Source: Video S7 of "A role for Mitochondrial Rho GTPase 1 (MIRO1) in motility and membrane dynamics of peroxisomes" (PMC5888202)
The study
The authors put a version of MIRO1 targeted only to peroxisomes (Myc-MIRO1-Pex) into cultured cells, including skin fibroblasts from a healthy control and from patients lacking PEX5 or PEX14, film peroxisomes live and track them automatically. MIRO1 is known for linking mitochondria to microtubule motors.

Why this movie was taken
It is the control, without Myc-MIRO1-Pex, for the PEX14-deficient fibroblasts. PEX14 belongs to the machinery that imports matrix proteins into peroxisomes; because import is defective, peroxisomes are labelled on their membrane with EGFP-ACBD5 TMD-T (EGFP fused to the transmembrane and tail region of ACBD5; green). Single panel, spinning-disk microscopy at 37°C. The methods give stacks of 9 planes (0.5 µm, 100 ms exposure per plane) taken in a continuous stream; the movie has 125 frames and plays at 10× speed. No clock is printed and the exact frame interval is not stated. Scale bar 20 µm.

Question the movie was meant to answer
In a PEX14-deficient fibroblast without added MIRO1, what do peroxisomes look like, how many are there, and how do they move, if at all?

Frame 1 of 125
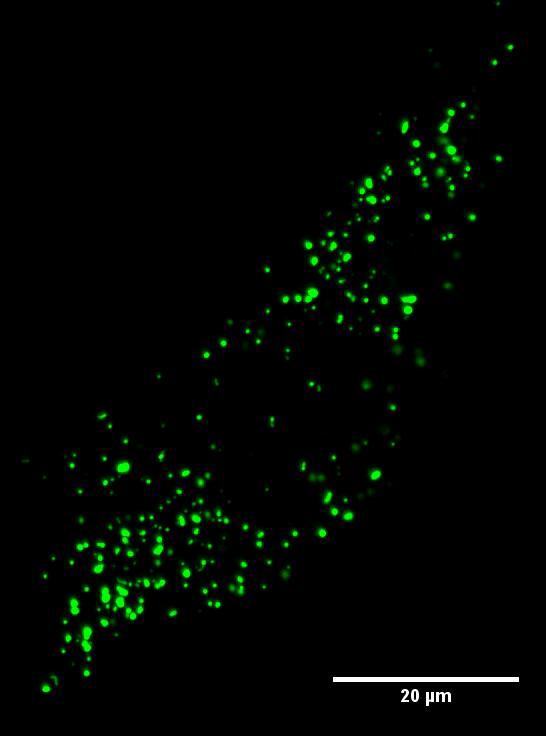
This fibroblast still makes peroxisomal membranes although it lacks PEX14, the docking protein that lets PEX5 deliver matrix enzymes. Membrane proteins use a separate route: tail-anchored proteins such as ACBD5 are inserted with the help of PEX19 and PEX3, so EGFP-ACBD5 TMD-T can mark organelles that are probably largely empty of matrix enzymes. Its signal sits in discrete puncta, with no obvious mitochondria-like network.

By eye, the cell holds a few hundred peroxisomes. Most are round and separate; they range from faint specks to bodies about 1 µm across, though blur and bright signal exaggerate size. Some touch in pairs or short rows, which could be clusters, dividing organelles or chance overlap. Long tubules are not evident. The organelles fill both arms of the spindle-shaped cell and are sparse in a central region, probably over the nucleus.

In other mammalian cells, most peroxisomes jiggle or drift while a minority run along microtubules, driven by kinesin and dynein. PEX14 has been reported to bind tubulin, so its loss could plausibly impair transport. Without peroxisome-targeted MIRO1, this control tests what motility the cell's own machinery supports. The wide distribution is compatible with past transport, but one frame cannot show movement.

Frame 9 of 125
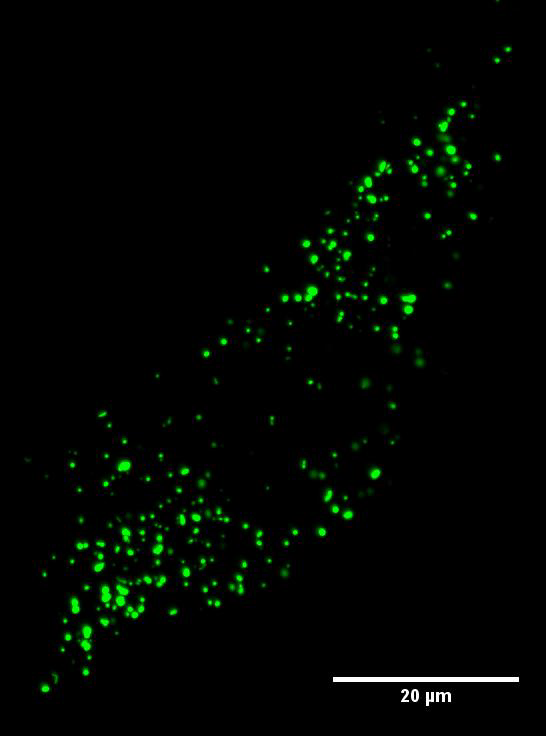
Without PEX14 or added MIRO1, this fibroblast still carries three peroxisomes over several micrometres within nine frames. In the upper arm, a bright, elongated peroxisome travels about 5 µm toward the cell body, roughly along the cell's long axis. It covers almost 1 µm per frame at first and about a third of that later, and ends beside a small group of peroxisomes. Nearer the nucleus, a small, faint peroxisome leaves a cluster at the base of this arm after frame 3 and has moved about 2.5 µm the same way. In the lower arm, another small one slips out of a group and runs about 4 µm toward the level of the nucleus, at roughly 0.5 µm per frame, passing a fainter neighbour.

If each frame is one nine-plane stack, these speeds of about 0.3–1 µm/s fit microtubule motors. Dynein is the likely driver if minus ends lie near the nucleus, but neither microtubules nor their polarity are visible here. Slowing could reflect crowding or weaker motor engagement.

Most peroxisomes, including the large ones, stay within a fraction of a micrometre of where they began, probably tethered or confined. The system therefore mixes a largely static population with a few directed runs. PEX14 loss has not abolished transport, though it could still reduce its frequency.

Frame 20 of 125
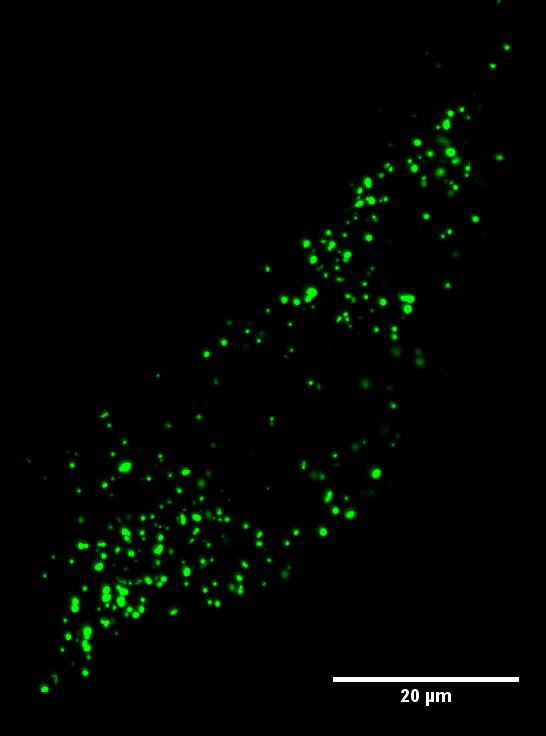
The elongated peroxisome in the upper arm keeps travelling, so the earlier slowing was not the end of its run. It covers about 5 µm more: roughly 0.5 µm per frame until it reaches two stationary bright peroxisomes, a near stall around frames 14–17, then a similar pace on a more sideways course. It leaves both neighbours in place and separate, so this was a passing contact with no sign of fusion. From frame 18 a faint, thin process about 1 µm long leads from its front, probably membrane drawn ahead by a motor or an ER contact. The stall and turn could reflect an obstacle, a change of microtubule or brief motor detachment.

A faint peroxisome at the arm's margin rests until frame 10, then runs about 4.5 µm toward the cell body at close to 1 µm per frame and stops against a bright one at frame 16. The small peroxisome at the arm's base adds over 1 µm and joins a touching pair by frame 13. The lower-arm runner instead reverses by just under 1 µm and settles beside the neighbour it had passed, as opposing motors or an elastic tether would allow.

Near the upper tip, another small one shifts about 0.7 µm inward. Long runs thus involve several peroxisomes, yet most of the crowded lower arm hardly changes.

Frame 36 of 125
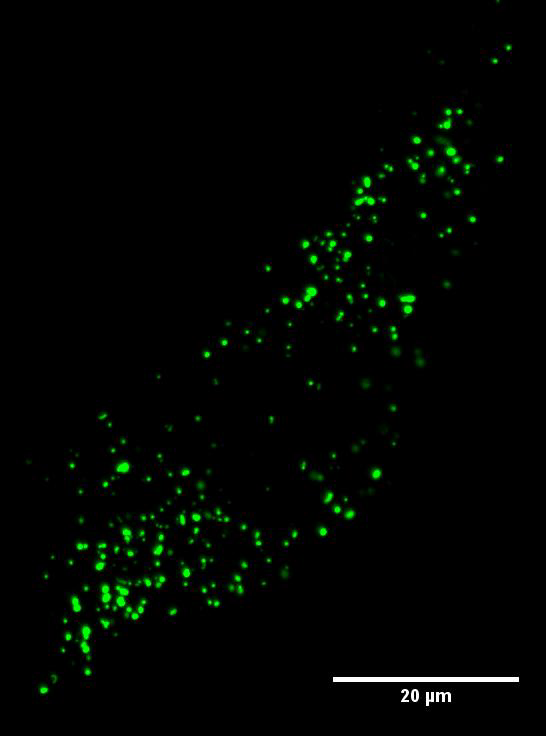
The cell's own machinery makes another directed run with a small peroxisome. The touching group at the base of the upper arm, which an earlier runner had joined, releases one body, perhaps that same runner resuming after a pause. It moves about 3 µm toward the probable nuclear region, fairly steadily at about 0.3 µm per frame until around frame 31, then stays in place. Run, pause and run again is what intermittent motor engagement would give, with dynein a reasonable guess, although a moving ER or mitochondrial contact could also pull the organelle.

The first, elongated traveller ends its run around frame 22. It slips back about 0.7 µm toward the round peroxisome it had passed and then rests close beside it, its thin leading process no longer visible. Recoil after a motor lets go, or a tether between the two, would explain the return.

The faint marginal peroxisome also starts to retreat, creeping just over 1 µm outward from the place where it had stopped. Near the extreme tip, a small one creeps about 0.6 µm outward, reversing its earlier inward shift. Most others, including nearly all of the lower arm, only jiggle, and their number and distribution look unchanged. Transport thus remains sparse, intermittent and reversible.

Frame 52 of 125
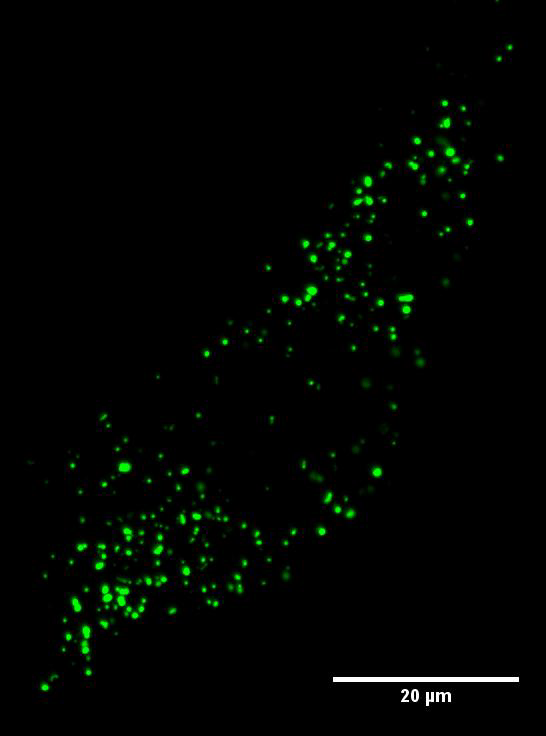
A peroxisome runs outward in this interval, showing that transport in this cell goes both ways. The faint marginal peroxisome of the upper arm, which had run toward the cell body and stopped, leaves its bright neighbours and travels about 4 µm away from the cell body at a steady 0.25 µm per frame. It ends close to where it had rested before its inward run. Retracing its path suggests a switch from dynein to kinesin on the same or a parallel microtubule. The outward leg is about four times slower than the inward one, so a drag from another motor, or a moving ER or mitochondrial contact, is also possible; none of these is labelled.

Near the upper tip, a small peroxisome creeps about 1 µm outward, less than 0.1 µm per frame, drawing gradually away from a brighter neighbour. Others in this arm shift about half a micrometre in differing directions, so movement of the whole cell cannot explain them all.

The first traveller stays beside its round neighbour, still elongated and undivided, with their centres about 1.3 µm apart. The lower arm keeps its pattern, with similar peroxisome numbers. In this cell lacking PEX14 and added MIRO1, directed transport is therefore occasional but bidirectional.

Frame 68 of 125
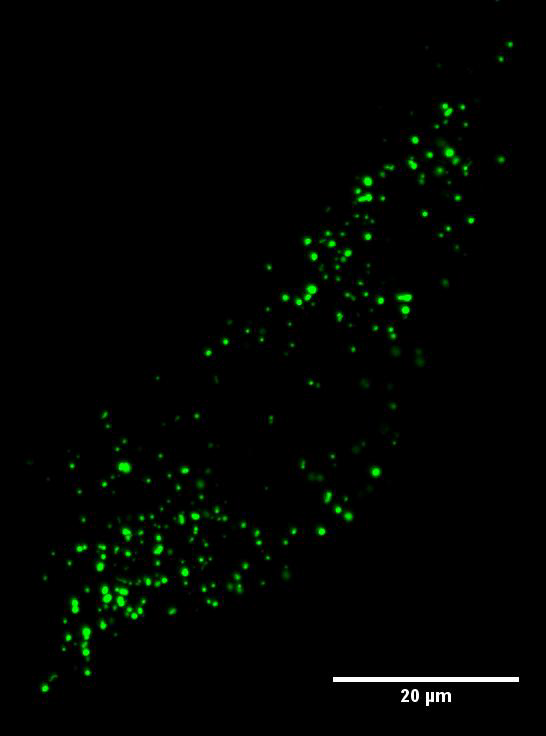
A bright peroxisome near the upper tip makes a short outward shift, so slow creep gives way to a modest directed step. It barely moves until about frame 60, then stretches along its path and advances roughly 1 µm by frame 68. It closes much of the gap to a neighbour and leaves one or two small, fainter peroxisomes behind. Stretching followed by separation fits a pull on one end, perhaps from kinesin or a moving ER contact. The faint bodies could be fragments from fission, but one was already alongside, so separating neighbours are at least as likely.

In the lower arm, the small peroxisome that ran early in the movie, or the one it parked beside, moves again: between frames 56 and 60 it advances just over 1 µm toward the level of the nucleus, leaving the other in place. This ends a rest of about 35 frames, as intermittent motor engagement or release from a tether would.

The first traveller and its round neighbour draw into a bar, their centres closing from about 1.3 to 0.9 µm. That probably reflects close contact, as mature mammalian peroxisomes rarely seem to fuse.

Most others only jiggle. In this cell, motility without added MIRO1 remains infrequent and, in this interval, short-range.

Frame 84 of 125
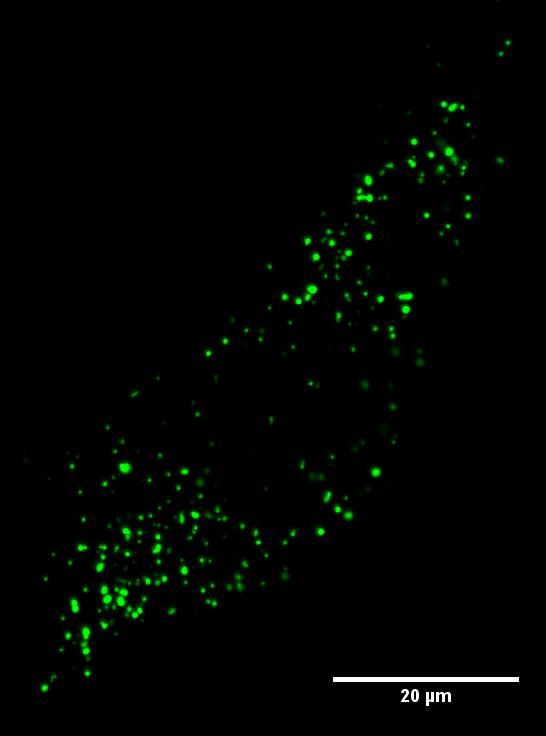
The cell makes another fast directed run, this time in the lower arm. A small, slightly elongated peroxisome at the cell margin holds its place until about frame 78, then travels roughly 4 µm along the margin, away from the arm's tip and toward the level of the nucleus, leaving a fainter neighbour behind. It accelerates from about 0.4 to 1 µm per frame and lies lengthwise along its path, though movement during the stack could exaggerate the length. The abrupt start after a long rest fits motor engagement or release from a tether. Dynein is plausible, but the motor and track are unlabelled.

Almost together with it, between frames 78 and 82, the small peroxisome that had stepped forward earlier in this arm moves about 2 µm more the same way and stops beside a stationary bright one. In the upper arm, another swings along a curved path of about 2 µm and ends next to a neighbour; the curve suggests a pull from a moving contact or a bent track.

Near the upper tip, the bright peroxisome shifts just under 1 µm into a row with its neighbours. The first traveller and its partner, which had formed a bar, resolve again into two touching bodies, supporting contact rather than fusion. Most others stay put.

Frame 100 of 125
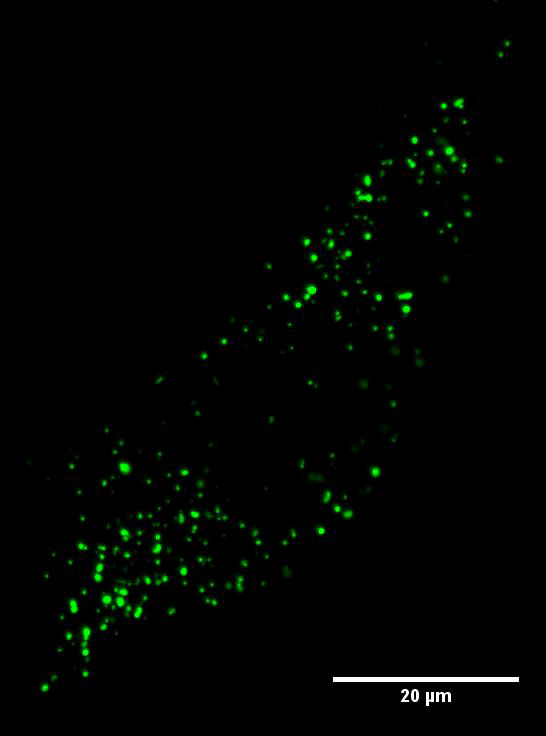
The marginal peroxisome in the lower arm finishes its run by slowing and stopping, the same run-then-park pattern as the first traveller. It covers about 3 µm more toward the level of the nucleus, at 0.2–0.4 µm per frame, roughly half its earlier speed. From about frame 95 it stays put, having reached the spot where a faint peroxisome had been resting. A contact or tether there could hold it, as could motor detachment; overlap in projection is also possible.

Deeper in that arm, a bright, round peroxisome leaves a cluster between about frames 89 and 95, moves about 1.5 µm, mostly across the arm, and parks against another. Near the upper tip, the bright peroxisome shifts just under 1 µm outward and now touches its neighbour. All three short trips end beside another peroxisome, perhaps only because the cytoplasm is crowded.

The first traveller and most others remain confined, so endogenous motility stays sparse and intermittent.

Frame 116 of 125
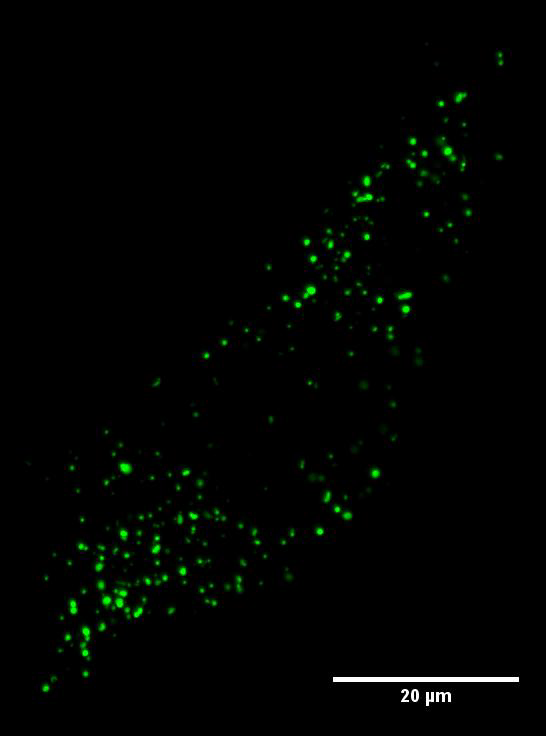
No peroxisome makes a long run here, but a short trip is undone. The bright peroxisome in the lower arm that had crossed to touch a neighbour leaves it after frame 104 and moves about 1 µm back toward the cluster it came from. Its parking was therefore a contact of limited duration, not lasting capture. A return like this fits an elastic tether to its original group, opposing motors, or flow in the cytoplasm.

At the extreme upper tip, the outer of two small peroxisomes moves about 1 µm toward the cell body while the inner one stays. The two overlap at frame 115, and at frame 116 one lies beyond the other's resting place. The outer one has probably slipped past, though their similar brightness leaves the identities open. Just below, the bright peroxisome and its touching neighbour move about 0.7 µm outward and swing into a tilted row, so the whole tip is not simply retracting.

Farther down the upper arm, a diffuse body resolves into two. It looked like a sharp spot over a blurred one at frame 100, so overlapping neighbours at different depths are likelier than division.

The first traveller stays against its partner. Most peroxisomes keep their places, which supports confinement as the default state in this cell without added MIRO1.

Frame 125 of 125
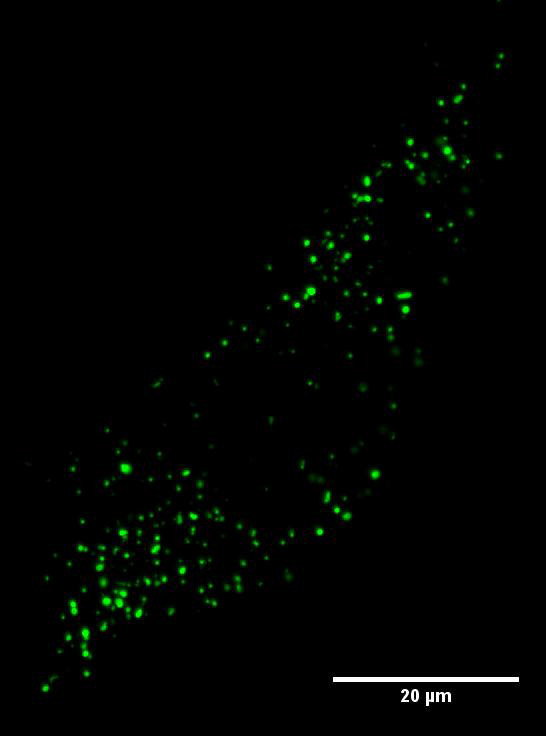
The cell ends the movie in its default state, with peroxisomes confined and only short shifts near the upper tip. There, a small peroxisome draws away from the bright one it was touching. It moves just under 1 µm outward, mostly by frame 121, while the bright body drops back slightly, leaving a gap of about 1.5 µm between their centres. Brief contact followed by a weak motor or ER pull would explain this. The remaining body still looks elongated, so division cannot be excluded, but no drawn-out bridge supports it. At the extreme tip, the two small peroxisomes jump to about 1.5 µm apart within one frame, then ease back to about 1 µm, which argues against a rigid shared tether.

The first traveller remains beside its partner, with no sign of division, and the lower arm only jiggles. Over the whole movie, this PEX14-deficient cell keeps a few hundred mostly punctate peroxisomes, spread through both arms, with a handful of directed runs, mostly toward the cell body. PEX14 and added MIRO1 are therefore not essential for such runs. In HeLa cells, PEX14 knockdown makes long-range peroxisome transport less frequent [PMC7001505]; whether that holds here needs many cells compared with control fibroblasts.

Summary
This PEX14-deficient fibroblast still inserts EGFP-ACBD5 TMD-T into peroxisomal membranes, probably largely empty of imported enzymes, and holds most of these organelles in place. They fill both arms of the cell and are sparse over the probable nucleus. Throughout frames 1–125 most only jiggle, as expected if they are tethered or confined.

The exceptions are intermittent runs, probably motor-driven. In frames 1–22 an elongated peroxisome travels about 10 µm down the upper arm toward the cell body, then slips back and stays against a round neighbour. In frames 3–13 a small one runs about 4 µm inward at the arm's base, and in frames 20–31 that one or a neighbour continues about 3 µm. In the lower arm, a small one runs about 4 µm in frames 1–10; it or the one it parked beside moves on at frames 56–60 and 78–82. A faint one runs about 4.5 µm inward in frames 10–16 and returns outward, mostly in frames 34–52. In frames 78–96 another covers about 7 µm along the lower arm's margin, then parks. Short shifts and slow creep occur between runs, especially near the upper tip.

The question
The movie answers the question partly. Peroxisomes are mostly separate, round puncta of varied size, with some pairs, short elongated bodies and an occasional thin process, but no evident long tubules. About 260–290 can be counted, without a clear change by frame 125, although the signal fades by almost half and faint ones are hard to count. Most are confined, but a handful of directed runs show that neither PEX14 nor added MIRO1 is essential for these; endogenous Miro is not excluded, although mouse fibroblasts lacking Miro1 and Miro2 keep fast directed motility [PMC6284566]. If one frame equals one 0.9 s stack, the fastest reach about 1 µm/s.

In the paper's healthy-control movie, one fibroblast holds about 500 puncta that look smaller and more uniform, and larger displacements seem more frequent, though crowding makes identities there uncertain. Fewer, larger membrane ghosts are known from other import-deficient fibroblasts [PMC5958128], and PEX14 knockdown reduces long-range runs in HeLa cells [PMC7001505]. One cell of each kind cannot establish that PEX14 loss is the cause here.

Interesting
1. Most clear runs head toward the cell body or nuclear level, and the one long outward run (frames 34–52) is about four times slower than the same peroxisome's inward run. This could reflect dynein bias, but the runs are few. Test by tracking many cells with labelled microtubules and centrosome, with and without dynein inhibition.

2. Moving peroxisomes often stop beside others (frames 16, 22, 82 and 95), and some later leave again (frames 34 and 104). Contacts or shared ER tethers might capture them for a time; crowding is equally plausible, so confidence is low. Test by comparing stopping sites and dwell times with randomized positions, imaging the ER, and depleting ACBD5 or VAPB using a marker that lacks ACBD5 sequence.

3. A separate elongated body at the upper arm's base persists from frame 1 to 125 without visible division. It could be stalled before fission, or two touching organelles; roughly two minutes, if frames are single stacks, is too short to infer a defect. Confidence is moderate for persistence, low for cause. Test with super-resolution, longer filming and labelled DRP1 or MFF, against control fibroblasts.

